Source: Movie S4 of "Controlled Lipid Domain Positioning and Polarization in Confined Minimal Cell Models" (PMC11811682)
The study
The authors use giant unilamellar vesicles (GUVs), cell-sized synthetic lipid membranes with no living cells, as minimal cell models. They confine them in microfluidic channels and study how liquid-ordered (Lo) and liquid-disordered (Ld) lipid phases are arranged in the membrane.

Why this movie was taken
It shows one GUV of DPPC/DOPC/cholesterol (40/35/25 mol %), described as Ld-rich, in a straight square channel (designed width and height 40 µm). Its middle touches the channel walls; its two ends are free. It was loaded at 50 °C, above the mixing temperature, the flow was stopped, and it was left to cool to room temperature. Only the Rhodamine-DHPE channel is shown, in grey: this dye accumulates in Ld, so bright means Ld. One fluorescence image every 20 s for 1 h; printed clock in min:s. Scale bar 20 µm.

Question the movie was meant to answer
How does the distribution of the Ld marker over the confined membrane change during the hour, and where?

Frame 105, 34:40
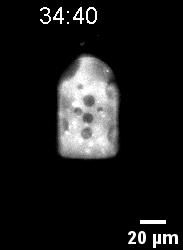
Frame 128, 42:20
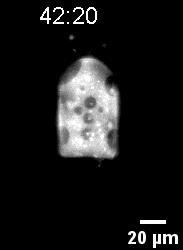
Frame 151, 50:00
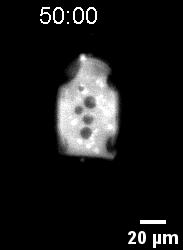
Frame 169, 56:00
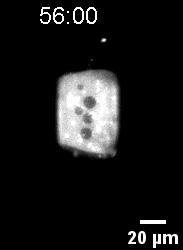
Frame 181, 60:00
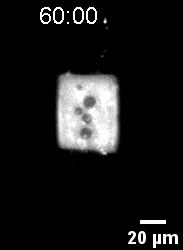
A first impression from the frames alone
Rearrangements at the two ends repeatedly coincide, although the middle islands do not move. Seen: at 34:00-34:40 one end becomes fully Lo-capped, and at 34:20 the dark domain at the base of the opposite cap spreads into a shoulder. At 55:40-56:00 the second cap converts, and the long-lived notch at the first end closes in the same interval. A weaker case is 51:00-51:40: a gap refills at one end and a side domain disappears at the other. The ends are about 60 µm apart and the islands between them stay put. Known: a closed fluid membrane is nearly area-incompressible, so lipid displaced at one end must be made up elsewhere. Inference: the caps may exchange lipid along the four channel corners, which would act as low-drag gutters around a stationary wall-facing membrane. Three episodes could still be chance.

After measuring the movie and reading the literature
One real coincidence, but no proven end-to-end coupling
Lipid patches at the two ends of one squeezed vesicle rearranged in the same 20-second step in 1 of the 3 claimed episodes; the other two were weak or about a minute apart, and overall the two ends coincided no more often than chance.

First, what is missing or contrary. The test this idea needs, an excess of simultaneous events at the two ends over time-shifted controls, came out negative: 1 or 2 coincidences among the six largest events per end, against 0.8 expected. Lipid flow along the corners could not be tested properly; photobleaching, tension measurement and round channels are unavailable. One vesicle was measured.

As the vesicle cools, dark Lo patches collect at its two free ends and merge. Of three claimed joint rearrangements, one is as described. Between 34:00 and 34:40 two Lo domains at the bottom fuse into one cap, and in the same two frames the upper-left notch becomes a broad shoulder. Both dye channels show it, with no repeated frame, focus change or large stage jump. At 56:00 the top cap converts sharply, but the bottom notch fades over several minutes. Around 51 min the top changes at 50:40 and the bottom 40-60 s later. Large changes at 19:20, 26:20 and 54:40 have no partner.

Some measurements go against this reading. Plain image change at the two ends is correlated at zero lag, even after regressing out the middle, and Ld areas at the ends change in opposite directions. The edge-shape test does not reproduce the correlation, and image jitter of 0.4 pixel would give the opposite area changes; that step is inference. At 34:20 the red signal along both side walls also shifts 1.5-3 px toward the bottom while the centre stays still, which only 1.5-6% of frames match. It does not persist and is absent in cyan, so it is inconclusive.

Independent evidence is thin. In Movies S5/S6, 1 of 3 four-lobed vesicles has two lobes flattening in the same 30 s step, while other lobes convert alone. These were judged by eye, since two automatic detectors missed them.

The source paper, the only paper opened, reports fusion in the caps and drift of domains along edges, but never compares timing at the ends; Figure 2C skips these moments, and Figures 3-5 and S4 are end points. Six searches found no such report.

Conclusion: one striking coincidence is real; repeated coupling is not demonstrated, and independent local fusion suffices. Coupling through pressure or tension remains possible. Faster imaging of many vesicles would decide.

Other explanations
(a) Mechanical coupling through lumen pressure or vesicle-wide membrane tension: fusion in one cap tips a metastable domain in the other (about 22%). For: frame 104; S6 frame 77. Against: the large bottom changes at 59 and 80 leave the top unchanged. No tension or pressure readout, so untested.
(b) Lipid exchange along the four corners, the first reader's idea (about 8%). For: the paper saw domains move along channel edges; at frame 104 both side-wall strips in the red channel shift about 1.5-3 px toward the bottom while the centre stays still, a mean shift reached in 1.5-6% of frames. Against: that shift is transient (red returns to about 0 on the left by frame 107), the cyan channel does not show it, normal strip noise is 1-1.2 px, and injected shifts at 104 were recovered with an offset. Nothing consistent at 169. Net area changes at the ends are not equal and opposite. Inconclusive, not excluded.
(c) Focus, stage or splice artefact (about 7%). For frame 104 unlikely: no duplicate frames, no unusual sharpness, registration step at most 0.45 px, both channels agree. For the raw correlation and the area anticorrelation it is the likeliest cause: edge-shape analysis gives r about 0, and whole-vesicle axial jitter of about 0.4 px would give the anticorrelation. That is inference; no clean stage reference was found.

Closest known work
Opened: PMC11811682 only, the source paper. Same: this vesicle, domain fusion in free caps, domain movement along edges. Different: no timing of one cap against the other. Left as new: one exact coincidence at frame 104, not shown to exceed chance. Abstracts only, not opened: PMC13706962 (simulated multicomponent vesicles in a narrow channel, inextensible membrane, but with flow; no opposite-end coincidence in the abstract); PMC4197780 (vesicle-wide phase behaviour synchronised with swell-burst cycles in unconfined vesicles in a hypotonic bath); PMC10784401 (theory of shapes of two-phase vesicles). Six searches returned no report of coincident rearrangement at opposite caps; this covers only titles and abstracts in the open part of PubMed Central.

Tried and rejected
Raw image-difference correlation (significant, but shared with the middle region and absent from edge shapes). Ld-area anticorrelation as exchange (fits jitter). Island centroids and S3 apices as stage reference: too noisy. S6 lobe brightness and lobe edge-radius detectors: both missed visible conversions. Wall-strip displacement as a flow test: a red-channel shift at 104 that did not persist or appear in cyan. Withdrawn from my first version: 'no axial jump at the walls' (too strong) and the 15% scale-bar mismatch (measured bars give about 0.77 and 0.72 µm per px). Could not be run: photobleaching, tension readout, round channels, faster imaging.

